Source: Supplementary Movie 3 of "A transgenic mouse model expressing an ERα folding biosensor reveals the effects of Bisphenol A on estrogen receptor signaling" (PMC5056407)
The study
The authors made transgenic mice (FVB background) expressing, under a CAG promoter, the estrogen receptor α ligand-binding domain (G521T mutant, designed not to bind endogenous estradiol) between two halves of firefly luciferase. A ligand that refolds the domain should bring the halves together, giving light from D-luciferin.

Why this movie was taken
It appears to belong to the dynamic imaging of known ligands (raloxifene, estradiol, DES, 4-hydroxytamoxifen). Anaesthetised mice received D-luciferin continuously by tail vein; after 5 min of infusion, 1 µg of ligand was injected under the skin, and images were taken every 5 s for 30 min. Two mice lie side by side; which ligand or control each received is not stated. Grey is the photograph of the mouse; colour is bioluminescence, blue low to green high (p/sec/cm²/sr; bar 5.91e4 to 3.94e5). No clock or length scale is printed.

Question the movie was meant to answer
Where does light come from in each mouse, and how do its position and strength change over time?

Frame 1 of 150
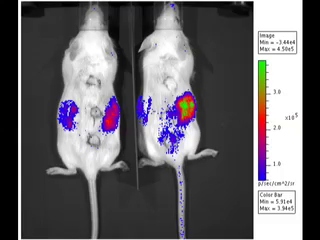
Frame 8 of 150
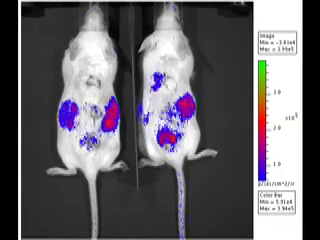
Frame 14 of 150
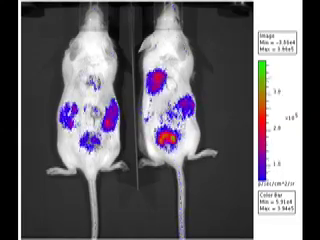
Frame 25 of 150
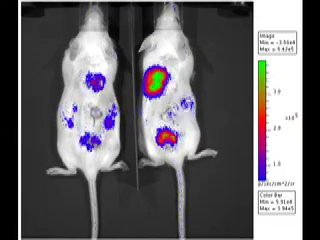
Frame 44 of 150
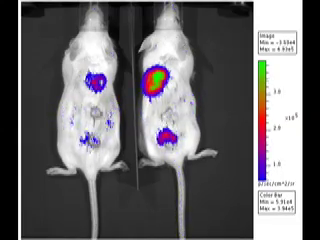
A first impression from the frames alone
Two trunk sites in one animal run different rise-and-fall courses, and a simple delay does not explain them. Seen in frames: the lower source emits from frame 1, plateaus around frames 13-21 and is fading by frames 35-50. The upper source first shows around frame 5, keeps rising to about frame 27, stays broad to about frame 37, then falls later and by a smaller fraction. The gap between onsets looks shorter than the gap between peaks, so injecting the lower site first would not by itself turn one curve into the other. Inference: the sites differ in ligand, dose, depth or local clearance. A ligand that leaves its depot or pocket quickly would give the early short course, and a slowly absorbed or slowly released one the late broad course. A shared fall in luciferin would act on both sites and could not alone stagger the peaks. Onset comparison is limited by the display threshold and by the missing pre-injection image.

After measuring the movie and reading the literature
Two skin sites glow and fade on different schedules
In one living mouse, two spots under the skin light up at different speeds, one peaking about 8 minutes before the other; the match to the paper's own graph suggests that the spots received different drugs (probably diethylstilbestrol and raloxifene), and the graph stops just before the slower spot begins to fade.

The right-hand mouse carries two sources of light on its back that keep different time. I converted display colours to radiance and followed both sites through the three passes, which re-sample a single course. The lower site rises from about 1.0 to 2.7 x 1e5 by frames 18-21 and has halved by frame 50. The upper appears at about frame 6, reaches about 4.6 and ends at 3.3. They are 7-9 frames apart at half-rise and about 13 at the peak. The upper stays above 80% of its maximum for 24 frames against 15-19, also in pixels that never clip. Shift and scaling leave a 3.1% error against repeat noise of about 1%. The same order is seen in 2 of 2 mice; the delay test works in one.

Two details need correcting. Lower-site light in frame 1 is diffuse and probably basal. And the upper site's smaller fall is partly a matter of timing: 29% against 51% from each peak, 29% against 41% over frames 31-50, and equal rates over frames 36-50.

No site swap, vehicle site or intact-luciferase control is available, so the cause is untested. What can be tested is identity. Fitted separately, the upper site matches the paper's raloxifene curve and the lower its DES curve at the same time scale and offset, and jointly with nearly the same gain. That scale makes the film 29.6 minutes long, as the Methods say, and the kinks coincide. Swapped sites and Movie 1 do worse. Against this, the left mouse does not match, peak radiance prefers another scale, a mixed pair of sites still fits to 3.6%, and the graph's units are tenfold higher. Different ligands at the two sites of this one mouse is the best reading, at about 85%.

The paper therefore already draws this result, and explains it by binding affinity. On the fitted clock, Fig. 4a stops at frame 31; in the remaining 11 minutes the raloxifene-like site loses about 30%. Basal flank light also fades, and in Fig. 4b a ligand expected not to bind rises and falls. One shared decay with two rise speeds fits as well as independent decays, so the late fall need not be ligand leaving. The left mouse, where the upper site stays flat while the lower fades, speaks against shared loss being everything. Movie 2 also has two staggered sites, there with the lower one late.

Delivery alone can move luciferase peak times, and ligand lifetime shapes split-luciferase signals elsewhere. The finding is real, but ordinary and largely published.

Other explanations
1. Same rise, different injection times (pure delay): about 10% as the whole story. For: sequential injection is likely; misfit is only 3.1%. Against: that is about three times repeat noise, the plateau is wider and the gap grows. Tested in 1 mouse.
2. Shared fall in luciferin multiplying both sites, with different rise speeds: about 50% as a contributor, under 10% alone. For: flank light, apparently basal, is gone by about frame 36; equal log slopes over frames 36-50; the shared-decay/different-rise model fits as well as a fully independent one (0.0190 versus 0.0189); in Fig. 4b even E2, expected not to bind, rises about 7-fold and falls. Against: left upper stays flat while left lower fades (1 of 2 mice against); flanks fall much earlier than the sites; over frames 31-50 the lower falls more than the upper; E2 in Fig. 4a drops only about 25%.
3. Site anatomy (depth, blood supply): about 15%. For: lower is early in 2 of 2 mice of Movie 3. Against: in Movie 2 lower is late, though ligands may differ. Untested, since sites were not swapped.
4. Display artefact (clipping, threshold, changed colour bar): about 3%; unclipped-ring and area measures agree.

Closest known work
PMC5056407 (source; opened in part) is the nearest: Fig. 4a appears to be this very experiment with the same two-speed result. Left as new: only the unplotted last 11 minutes, and the test against delay and shared decay.
PMC2910476 (opened at passages): subcutaneous tumours after one subcutaneous luciferin dose peak at 26.3 min on day 3 and about 10 min from day 10, presumed due to vasculature. Same: delivery alone alters rise and peak time. Differs: bolus substrate, tumour cells, no ligand.
PMC5660082 (opened at passages): split-luciferase S1P1 mice; short-acting RP-001 gives an early signal, FTY720 a later, longer one. Same: ligand lifetime shapes complementation in vivo. Differs: hours, systemic dosing, other receptor.
PMC3429467 (not opened; abstract in search): ER-coactivator sensor.

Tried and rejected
Treating the three passes as separate responses (re-samples of one course). Reading exact Image Max values through the film (too blurred). First Movie 1 decode used the wrong bar column, redone in a check. Movie 1 as source of Fig. 4a: 7.4%, with or without bad frames. Left mouse as source: 5.0-6.4%. Tail light as substrate gauge: 12 pixels, mostly below threshold. Left-mouse late slopes: threshold-biased. Left-mouse shift test: negative gains, discarded. My first wording that the smaller upper fall is mostly a timing effect: too strong, since frames 31-50 still give 29% versus 41%.

